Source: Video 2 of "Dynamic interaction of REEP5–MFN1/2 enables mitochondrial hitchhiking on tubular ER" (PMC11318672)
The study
The authors study proteins of the endoplasmic reticulum (ER) and of mitochondria in cultured mammalian cells, using biochemistry and live imaging, and ask how the two organelles relate to each other.

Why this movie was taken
In ordinary cells the ER and mitochondrial networks are too intermingled to see where each protein sits. Live COS-7 cells were given hypotonic medium (5% DMEM in water) during imaging, a treatment used to swell organelles so that their membranes can be told apart. Green is mEmerald-REEP5, an ER tubule-shaping protein; red is HaloTag-MFN1 or HaloTag-MFN2, mitofusins used here to mark mitochondrial membrane. Both are expressed from transfected plasmids. Two cells are shown, apparently one after the other: the first frame is labelled Halo-MFN1 (0 sec), the last Halo-MFN2 (222 sec); the clock probably restarts between them. Laser-scanning confocal, one frame every 3 s, over 3 min per cell, played at 5 frames/s. White arrowheads, where present, are the authors' marks. Scale bar 1 µm.

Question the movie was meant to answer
How are the green and red signals arranged relative to each other during hypotonic treatment, and does this change over time?

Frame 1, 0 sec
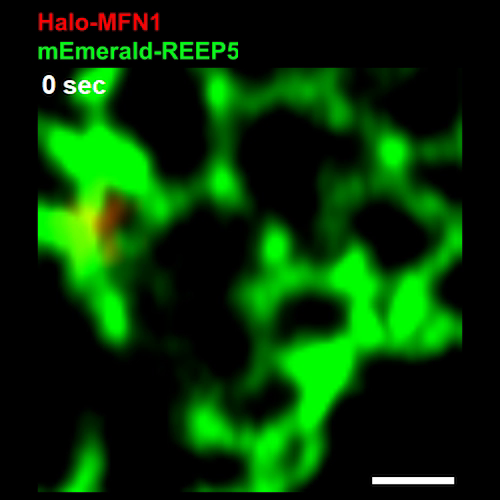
The ER at the edge of this COS-7 cell is still a connected network of tubules, with no large vesicles yet, so hypotonic swelling has not visibly begun. REEP5 is known to sit in the ER membrane through hairpins that wedge into its cytosolic leaflet and help bend it into tubules. Here it traces thin strands meeting at junctions around open cytoplasm, in meshes about a micrometre across. The broader, saturated patches are probably dense tubule clusters or small sheet-like areas, perhaps exaggerated by overexpression.

MFN1, a GTPase of the outer mitochondrial membrane, normally tethers mitochondria to one another for fusion. It appears only in one small patch, probably part of a mitochondrion, nestled against a dense stretch of ER and partly overlapping it. ER and mitochondria commonly hold contacts with gaps of tens of nanometres, well below confocal resolution, so this overlap cannot distinguish close apposition from MFN1 within ER membrane.

The hypotonic medium should help: water drawn into the cell and its organelles should inflate tubules into rounded compartments whose membranes can be resolved separately. The test is then whether MFN1 stays on a distinct mitochondrial membrane, keeps touching the ER at particular sites, or shares the REEP5-labelled membrane.

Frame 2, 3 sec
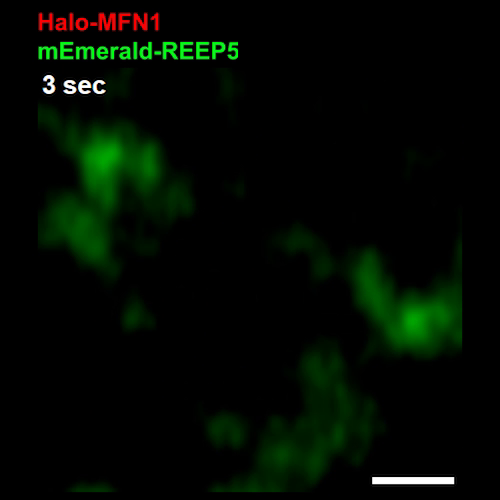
The ER has probably slipped partly out of the focal plane rather than come apart. REEP5 dims across the whole field within one 3 s interval, and MFN1 drops below detection at the same time. Membrane proteins are not degraded that fast, and bleaching in a single interval would be unlikely to take both fluorophores down so sharply. A cell that begins to swell, or is jolted as the hypotonic medium arrives, could change height by enough to do this.

What remains of REEP5 lies mostly where the ER was densest, including the stretch that had cradled the MFN1 patch, while the thin tubules between have faded from view. These gaps therefore cannot be read as ER fragmentation, which hypotonic stress can cause. The surviving patches are blurred and somewhat displaced, with no clear rounded, hollow compartments, so organelle swelling is not yet evident. With MFN1 unseen, its relation to the ER cannot be judged here.

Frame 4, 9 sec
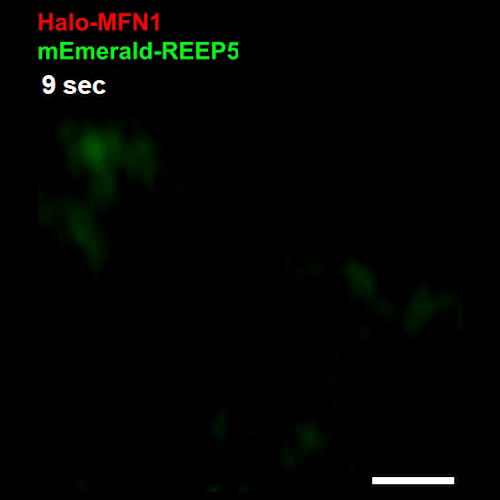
The ER probably keeps its overall layout while moving further out of the focal plane. REEP5 changes little between 3 and 6 s, then falls sharply everywhere by 9 s. This stepwise loss fits a cell shifting in height better than steady bleaching, although only a return of the signal would settle it. The densest ER regions persist longest and stay near their earlier positions, while the fainter stretches between them drop out, so the apparent breaks are not evidence that the network has fragmented.

Before the drop, the dense patches changed outline modestly within 3 s. Living ER remodels on this timescale, but a changing optical section through a three-dimensional network would look the same. No REEP5-lined hollow compartments have appeared. Water may already be entering the cell and lifting or rounding it, but organelle swelling is not visible yet. MFN1 remains undetected, so its relation to the ER is still untested.

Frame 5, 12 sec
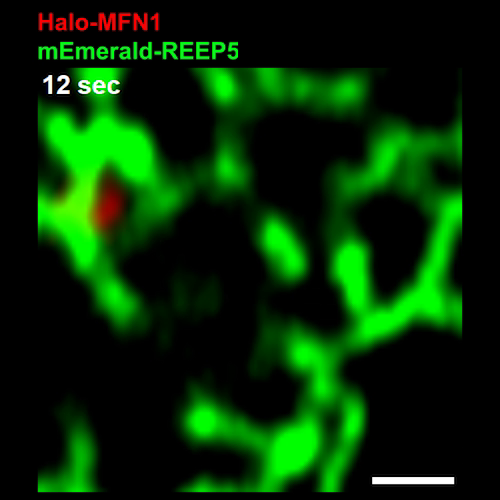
The ER network is still there and largely continuous. REEP5 returns across the whole field within 3 s, again tracing tubules, three-way junctions and open meshes. Membrane and protein could not be rebuilt that fast, so this confirms that the earlier fading came from a change in focus, not bleaching or ER breakdown. That shift therefore need not mean the cell was swelling. The short, apparently isolated segments are probably tubules tilting out of the optical section.

MFN1 reappears beside the same dense ER region, in a pocket between REEP5-rich branches. Its signal also overlaps the adjoining ER strand and emerges faintly on the far side, as if a mitochondrion passes above or below the tubule. MFN1 within the ER membrane remains possible, since the two membranes are not resolved.

One ER junction is rounded and about 0.6 µm across, but it looks filled. It could be early dilation or a small sheet; no hollow swollen compartment is evident yet.

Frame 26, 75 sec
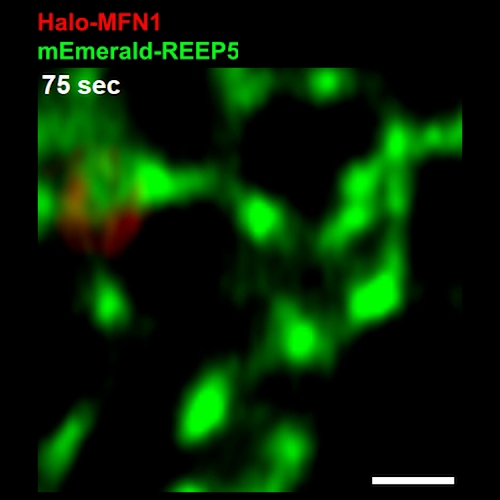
The mitochondrion carrying MFN1 is probably rounding and swelling slightly as water enters, with ER membrane closely applied to it. Its MFN1 patch becomes a rounded body about 1.2 µm across between 12 and 15 s, too abruptly for swelling alone, so the optical section probably reached its middle. The later gain, to 1.3–1.4 µm in many frames from 27 to 54 s, is small and irregular enough that changing focus could share in it. REEP5 first forms a partial collar around an MFN1-rich centre, then interleaves with MFN1 in patches. By 75 s, MFN1 on the side away from the dense ER lies largely free of REEP5, so the two labels do not coincide throughout. ER wrapping the mitochondrion fits, but a shared membrane is not excluded. Focus or bleaching could explain MFN1's later dimming.

The ER keeps remodelling: after 42 s one mesh narrows to a sliver as its bordering tubules draw together. REEP5 increasingly concentrates in filled bulges joined by faint strands, perhaps early beading, without clear hollow vesicles. The rounded junction noted at 12 s soon elongated, so it was not lasting dilation.

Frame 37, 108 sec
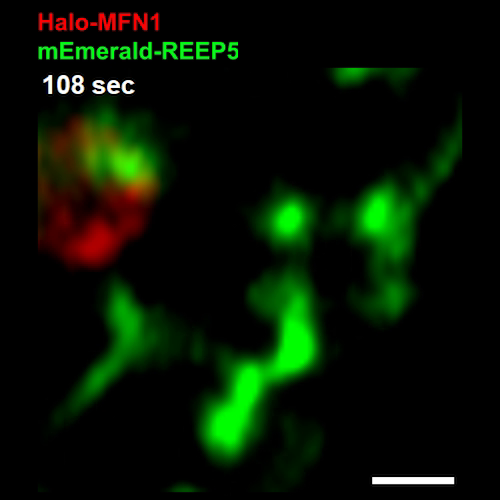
The swelling mitochondrion and its neighbouring ER now separate more clearly. MFN1 fades until almost none is left at 84–90 s, while REEP5 fills the same area as a dense mesh; MFN1 then returns faintly at 93 s and strongly by 108 s. The return makes bleaching an unlikely cause of the dimming noted at 75 s. More likely the mitochondrion left the optical section and re-entered it, with ER draped over or under it. MFN1 now spans about 1.8 µm, with REEP5 capping one side and little of it on the other. That favours ER wrapped against a larger mitochondrion, though a different section through it could add to the apparent growth, and the mixed border is unresolved.

The ER looks much sparser, but part of this arrives in one step. Between 90 and 93 s, as MFN1 reappears, the strand from the ER cap to the network and other faint ER across the field drop out together, and the area with clear REEP5 falls by nearly a third. A shift of the optical section explains that better than simultaneous scission. Afterwards the changes are gradual and probably real coarsening: a mesh collapses as its bulges converge, and other bulges stay joined through a thicker strand. Clear hollow ER vesicles are still absent.

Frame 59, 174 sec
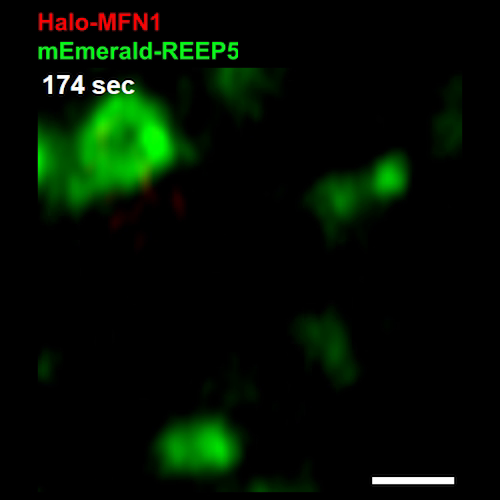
The ER next to the mitochondrion has now probably swollen into a vesicle. REEP5 outlines a rounded body about 1.2 µm across with a clear dark centre at 138–144 s and again from 168 to 174 s, which suggests membrane around an inflated lumen, though ER curled around something unlabelled could look the same.

MFN1 nearly vanishes at 135–141 s, partly because the mitochondrion slides toward the edge of the imaged area, returns by 153 s around a body of about 1.8–1.9 µm, then falls to specks by 174 s. REEP5 caps one side when MFN1 is strong and forms the clearest ring when it is weak, so two swollen compartments pressed together at different heights fit best. The cap I read as ER wrapping may be a slice of this vesicle. MFN1 flecks on the ring leave some membrane sharing possible.

The surrounding ER loses most visible tubules between 129 and 141 s, leaving separate bulges, and the links are still missing at 153 s although MFN1 is back in view. Faint strands join some bulges again at 168–171 s, so thinning of the network is likely but complete fragmentation is not shown.

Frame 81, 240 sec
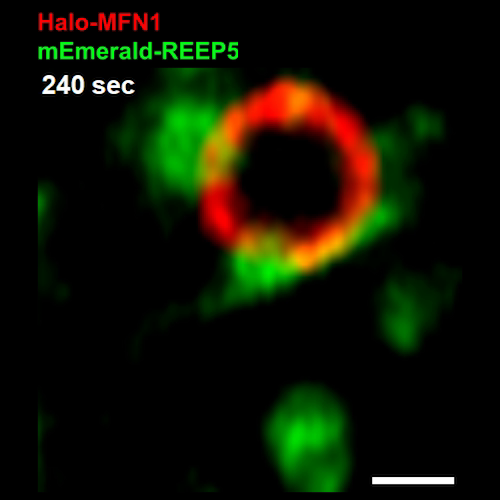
The mitochondrion is carried through the cell while ER stays attached, and the two now resolve as separate swollen compartments pressed together. MFN1 almost disappears at 207 s while the ER ring beside it stays sharp, then returns, so the optical section moved between the two bodies. From 219 to 237 s the mitochondrion travels about 2.5 µm, whereas a separate REEP5 vesicle deeper in the field hardly moves; this is transport or pulling, not drift of the whole field. The attached REEP5 vesicle follows only part of the way, so its contact swings around the mitochondrion's flank without letting go. A thinner ER crescent on the opposite side also keeps up. What drives the movement is not reported here.

MFN1 changes from a mottled disc to a bright, hollow ring about 2.2 µm across at 240 s, as expected when the section reaches a sphere's equator. Its larger size since 153 s may therefore be only partly real swelling. A second hollow REEP5 body at 186 s supports genuine ER swelling.

MFN1 encircles the mitochondrion, but REEP5 meets it in patches, where the signals mix. This favours discrete ER contacts, probably held by tethers, over one fully shared membrane. Blur could produce the mixing, though local continuity or some REEP5 on the mitochondrion remains possible, especially where they overlap without an obvious ER bulge.

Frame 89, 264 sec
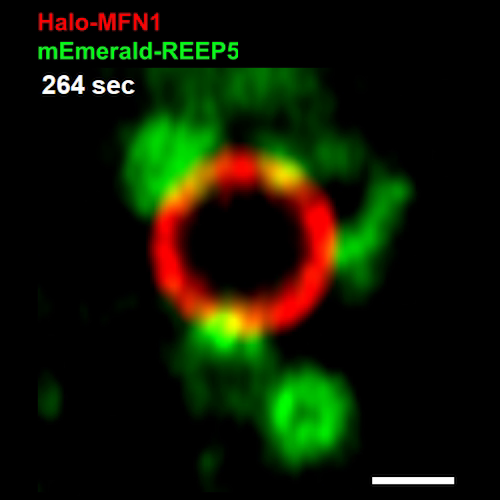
The swollen mitochondrion now seems to have stopped enlarging and is held by the ER at a few discrete sites. Its MFN1 ring stays round, hollow and about 2.2 µm across throughout, so its size has plateaued, at least in this section.

Between 255 and 264 s the mitochondrion shifts nearly 1 µm toward a separate ER vesicle that stays almost still, so this is not drift of the whole field. A compact REEP5 contact on its near side travels with it, and the large attached vesicle follows partly, its contact sliding around the ring. Another ER strand lies along the ring until about 252 s, then meets it at a narrower site. Such persistence during movement favours physical tethering over chance overlap, but the mixed signal cannot identify the tether or exclude local membrane continuity.

The separate vesicle shows a dark centre at 243 and 264 s, supporting a swollen ER lumen. Faint REEP5 strands reappear by 261 s, again arguing against complete fragmentation of the network.

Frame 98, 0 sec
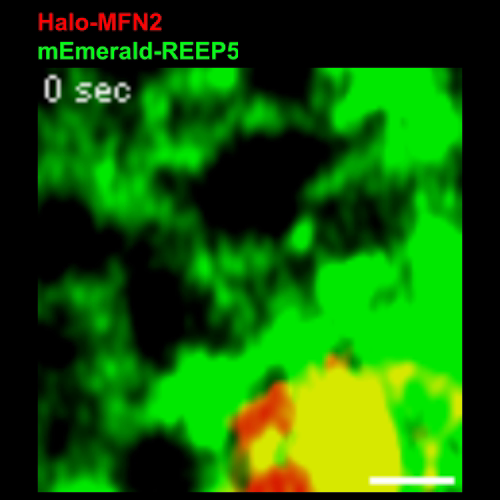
This is a second, unswollen cell, so the change from the MFN1 ring is not a response over time. Its ER is still a mesh of REEP5-labelled strands around open cytoplasm, merging into a dense region where saturation hides whether tubules or sheets are packed together. No REEP5-lined vesicles are evident.

MFN2, the related mitofusin, lies within or against this dense ER. It fills a block more than 1 µm across that overlaps REEP5, and extends as thin strands around REEP5-rich patches. Excess MFN2 is known to cluster mitochondria, so this may be a mitochondrial clump interwoven with ER. In other work a fraction of MFN2 has been placed on the ER, though this is debated; with both signals this strong, overlap here cannot test it. MFN2 patches with little REEP5 at the block's edge show that the labels are not identical even before swelling.

The first cell ended with its contacts intact, the authors' arrowhead beside the REEP5-MFN1 contact on the mitochondrion's vesicle-facing side.

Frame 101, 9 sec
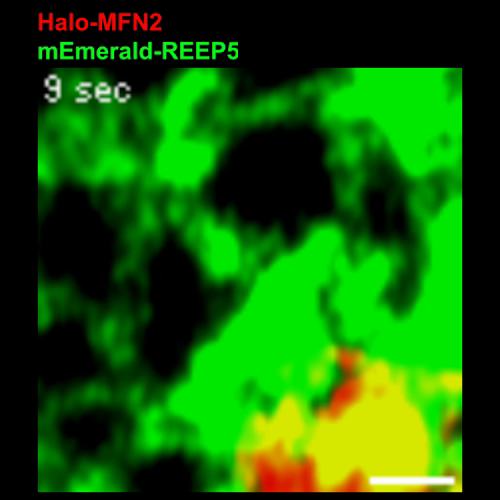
The ER of this second cell is remodelling quickly and may be starting to coarsen, but it is not yet visibly swollen into vesicles. From 3 s, the dense ER extends a REEP5-rich lobe that reaches the border of the largest open mesh by 9 s. Across that mesh, a fine strand becomes a thick band by 6 s, then narrows into a bulge joined to a curved strand. Tubules could be sliding and merging, or early water entry could be widening them; changing focus could mimic either. The mesh stays open, so the network is not collapsing.

MFN2 keeps its close association with this ER, but the overlap is rearranging. The REEP5-poor MFN2 edge present at 0 s becomes mixed by 9 s, while another REEP5-poor stretch grows along the ER-facing side from 3 s. Probably mitochondrial and ER membranes are sliding past each other, since a fixed shared membrane would be less likely to change like this. The small sideways shift of the MFN2 block is partly shared by neighbouring ER meshes, so it is not clearly mitochondrial transport.

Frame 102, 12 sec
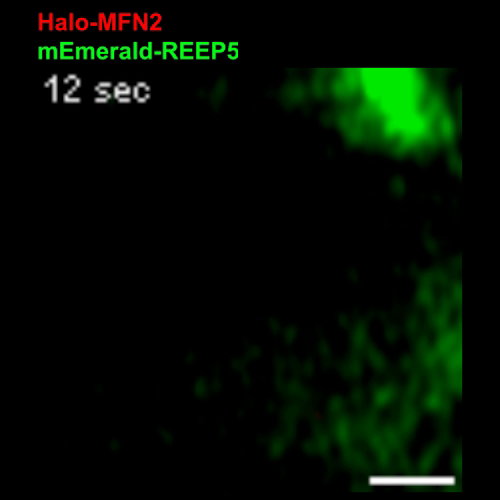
The ER and mitochondria of this second cell have most likely moved out of the optical section rather than come apart. Within 3 s, REEP5 disappears from the open meshes and falls to faint mottling over most of the dense ER, while MFN2 drops from a saturated block to a barely visible speck. As in the first cell, such an abrupt loss of both labels is too fast for protein turnover and unlikely to be bleaching. A jolt as hypotonic medium arrives, or early swelling that lifts the cell, could cause it; return of the signal would be the test.

One dense ER region farther from the MFN2 block stays bright, so the ER there probably extends deeper through the cell. Faint REEP5 also lingers where MFN2 vanished, perhaps ER above or below the mitochondria, although unequal label brightness could explain this. No swollen vesicles are evident. Changing focus may also have contributed more than I allowed to the apparent coarsening and membrane sliding by 9 s.

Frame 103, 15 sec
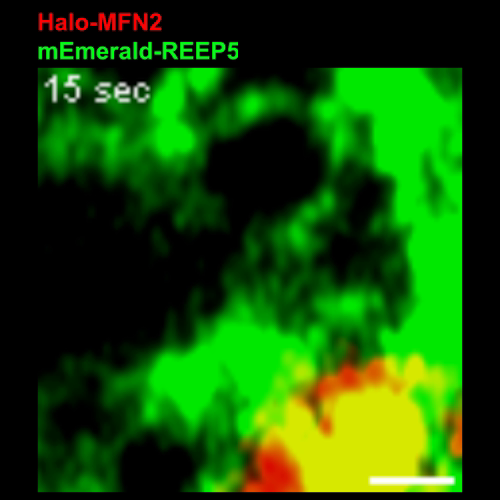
The ER and mitochondria of this second cell are largely back in the optical section. REEP5 strands and MFN2 return together within 3 s, too fast for membranes to reassemble, so the loss at 12 s was a change in focus, not breakdown or bleaching. Recovery is still incomplete: REEP5 is missing from a wide stretch of cytoplasm away from the mitochondria that held strands at 9 s, so its emptiness is not ER loss.

Where it is in view, the ER remains a mesh of strands around open cytoplasm, with dense REEP5-rich membrane flanking the MFN2 mass on both sides. One gap, about 1.3 µm across, has a beaded, uneven REEP5 border continuous with neighbouring strands, so it is more likely an open mesh than a swollen vesicle.

MFN2 forms a rounded mass about 2 µm wide, probably clustered mitochondria. REEP5 overlaps most of its interior, but a beaded MFN2 rim on the ER-facing side, and a patch on its flank, carry little REEP5. Mitochondrial membrane probably projects beyond the overlying or interwoven ER there. Saturation leaves the interior unresolved, so some MFN2 in ER membrane remains possible.

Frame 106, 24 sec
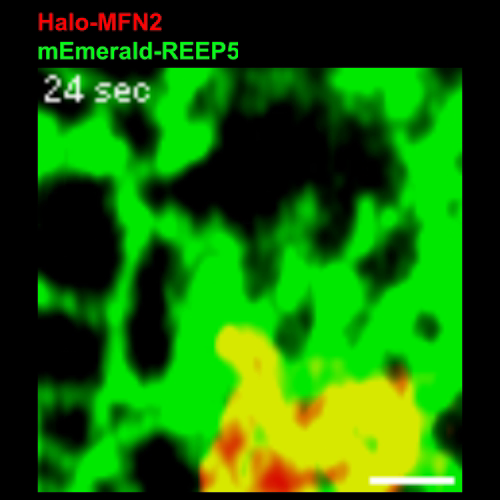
The second cell's ER is a continuous, living network and is not yet swollen. REEP5 strands and junctions fill the formerly blank cytoplasm by 18 s, so focus has now fully recovered. The gap with the beaded border now merges into a wider, irregular space, supporting an open mesh rather than a vesicle.

From 18 to 24 s, the pattern is steadier and the changes are probably real remodelling. A slender ER projection lengthens into the open space, and the mesh beside the dense ER narrows as its bordering strands draw together.

The MFN2 mass resolves into a main body and a hooked arm about 0.5 µm wide, separated by a REEP5-rich cleft, probably a mitochondrial tubule in a clump. REEP5 overlaps the arm and continues around it, so the ER may drape over it, but MFN2 within ER membrane is not excluded. REEP5-poor MFN2 patches persist at the base of the mass, so the labels remain non-identical.

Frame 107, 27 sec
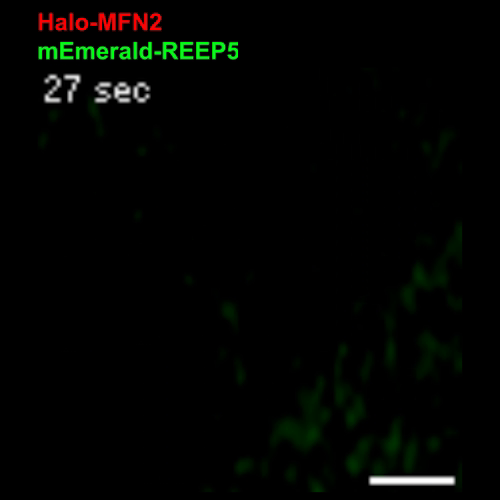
The second cell's ER and mitochondria have most likely left the optical section again, and further than at 12 s. Within 3 s REEP5 falls from a saturated network to faint flecks and MFN2 disappears entirely. This cell recovered from a similar loss by 18 s, so membrane breakdown or bleaching is again unlikely, though return of the signal is needed to confirm this. A repeated jump could be a jolt from the medium exchange or the cell changing height as it takes up water; the frames cannot tell which, so it is not evidence of swelling.

The remaining REEP5 flecks cluster in the formerly dense ER, including the area the MFN2 mass occupied. As at 12 s, this fits ER extending above or below the mitochondria, but unequal label brightness could give the same result. The flecks are too dim and broken to show ER fragmentation or vesicles, and with MFN2 unseen its relation to REEP5 cannot be judged.

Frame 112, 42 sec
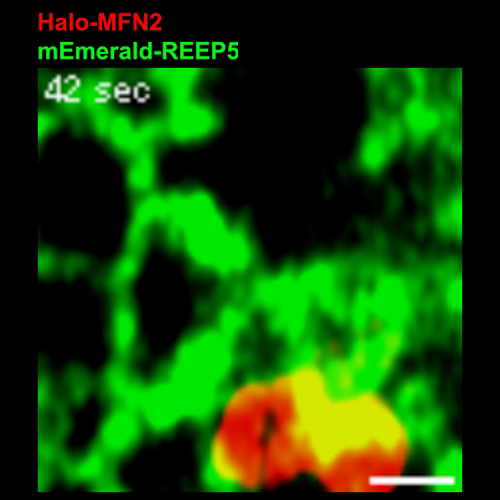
The second cell's ER and mitochondria survived the blackout and have probably begun to swell. Both labels are absent from 30 to 36 s; faint REEP5 returns at 39 s, and both are strong by 42 s, confirming that they had left focus rather than broken down or bleached. The ER is still continuous, but alongside thin strands it now has sausage-like, REEP5-filled bulges about 0.5 µm wide and over 1 µm long. Water entry widening the tubules would fit, though they could be small sheets or a different optical section. None is clearly hollow.

MFN2 now forms two rounded lobes, one about 1 µm across with a small dark centre, probably mitochondria rounding up or a tubule curled on itself. That lobe carries little REEP5 except along an edge, whereas REEP5 covers the ER-facing half of its neighbour. This fits ER pressed over one side, but a shared membrane remains possible. Small MFN2 specks within the adjoining ER could be mitochondrial edges or MFN2 in ER membrane.

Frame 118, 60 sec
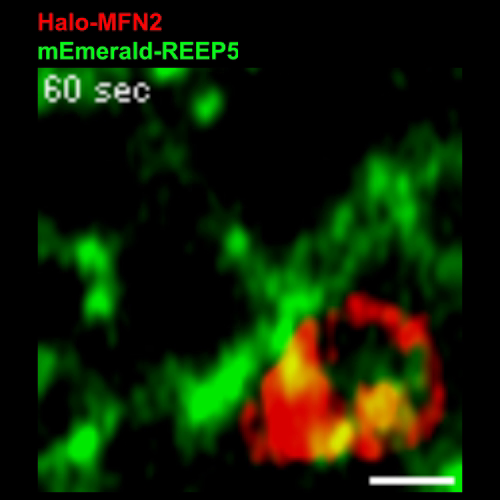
The mitochondria of this second cell are probably swelling while the surrounding ER beads and loses its links. The MFN2 lobe that REEP5 half covered at 42 s opens by 51 s into a hollow ring, about 1.4 by 1.9 µm at 60 s, as expected of an inflated mitochondrion, although a changing section or a mitochondrion curled into a cup could add to this. The MFN2 specks I noted within the ER grow into the ring's far arc, so they were more likely mitochondrial membrane than MFN2 in ER.

That arc carries little REEP5, whereas a REEP5 patch persists in the cleft between the lobes and others lie along the ring's opposite side. This favours localized ER contacts, but blending there leaves membrane sharing possible. Faint REEP5 inside the ring may be ER above, below or enclosed by it.

Nearby, one broad ER bulge divides into beads from 48 s, and bordering tubules fade while MFN2 stays bright. Fragmentation fits, but ER leaving focus or mEmerald bleaching could contribute.

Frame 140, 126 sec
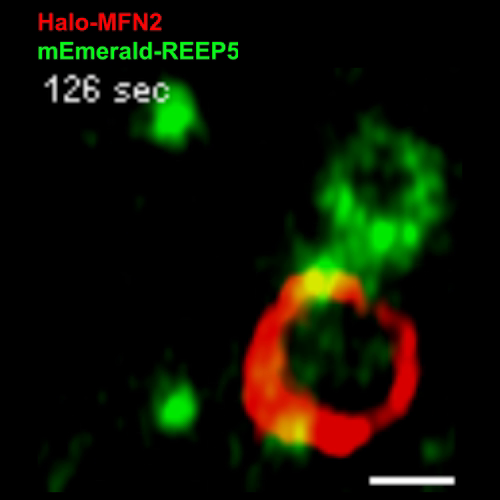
The two MFN2 lobes have become one swollen mitochondrial profile, and its ER neighbour has probably inflated too. By 69–72 s a single hollow MFN2 ring about 2.2 µm across has replaced them, and it stays near that size to 126 s, so enlargement was rapid and then levelled off. The lobes may have been folds of one mitochondrion that water intake smoothed out; fusion or a changing section could look similar. The thick ER-facing wall could be a remnant of that second lobe.

REEP5 meets the ring beside the ER throughout. By 126 s this contact narrows to a cap, joined by a short neck to a rounded ER body about 1.4 µm wide with a dark centre, probably a swollen vesicle. REEP5 already encloses dark spaces in this neighbouring ER from 69 s and intermittently after, so its inflation may have begun as early as the ring was complete, although small open meshes could look the same. A second mixed patch lies on the opposite side, while most MFN2 membrane carries little REEP5. This favours discrete tethering, though blending leaves local membrane sharing possible.

ER strands toward a side bulge are clearest at 93–111 s but gone by 126 s, leaving isolated bulges while the ring stays sharp. Some links may have broken, but strands here have come and gone before, so fragmentation is not established.

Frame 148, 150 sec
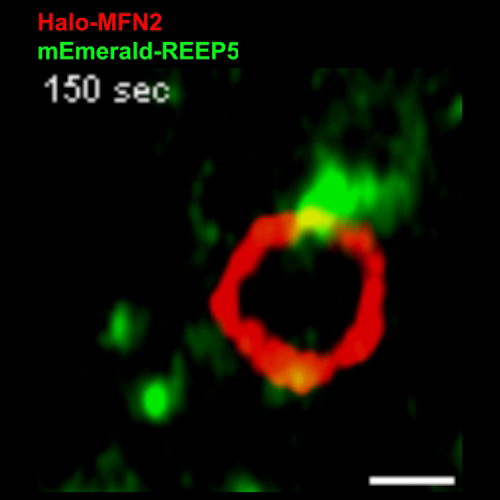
The swollen mitochondrion holds its size while its ER contacts persist but remain mobile. The MFN2 ring stays about 2.1 µm across as it drifts roughly 0.8 µm toward the ER vesicle's side, partly with neighbouring ER bulges. The REEP5 cap stays on the ring throughout, and the neck shortens until dense ER sits directly against it.

The opposite mixed patch slides along the ring from 141 s and weakens by 150 s. The cap shifts slightly the other way, so rotation alone does not explain this; a movable tether would. No clear MFN2 spreads into the vesicle wall, although proteins in freely continuous membrane would be expected to mix. This favours separate membranes in contact, but a local diffusion barrier or some REEP5 on the mitochondrion remains possible.

The vesicle's far wall fades, perhaps leaving focus, as does the faint REEP5 inside the ring, which was therefore probably ER above or below. Faint strands appear near the bulges at 138 and 147 s, so the surrounding ER is not wholly fragmented.

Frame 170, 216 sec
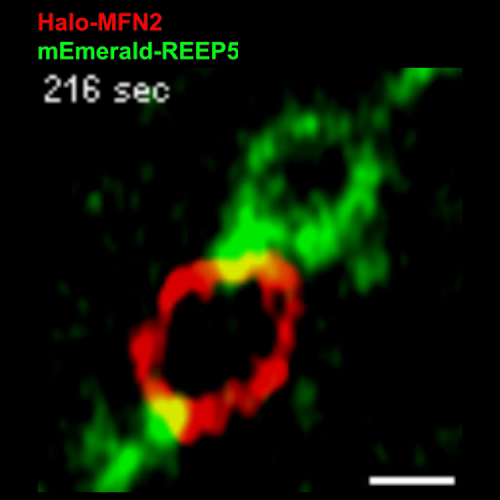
The swollen mitochondrion is drawn into an oval while ER stays attached at one side and repeatedly contacts the other. Its MFN2 ring drifts about 1 µm with the attached ER vesicle following. The ring keeps a long axis of about 2.4 µm, but its short axis falls from about 2.1 to 1.8 µm, mostly by 195 s, so the outline in this section narrows rather than holding its shape. The long axis lies roughly along the line between the two ER sites, which fits pulling by the attached ER, though partial loss of volume or a changing section could also narrow it. At 192 s part of the wall drops out and is back at 195 s, too briefly for a lasting rupture and probably a passing change of focus or movement.

The REEP5 cap persists throughout. The opposite contact strengthens from 156 s, weakens at 186–195 s, returns at 198 s and is strong at 216 s, shifted along the ring and joined to an ER strand. It may slide, or the strand may form a new contact.

The vesicle's far wall returns around a dark centre by 204–216 s, so it had probably left focus, although a ring of tubules could look similar. MFN2 still does not spread visibly around that wall, nor REEP5 around the mitochondrion. This favours separate membranes joined at tethered contacts, without excluding restricted local mixing.

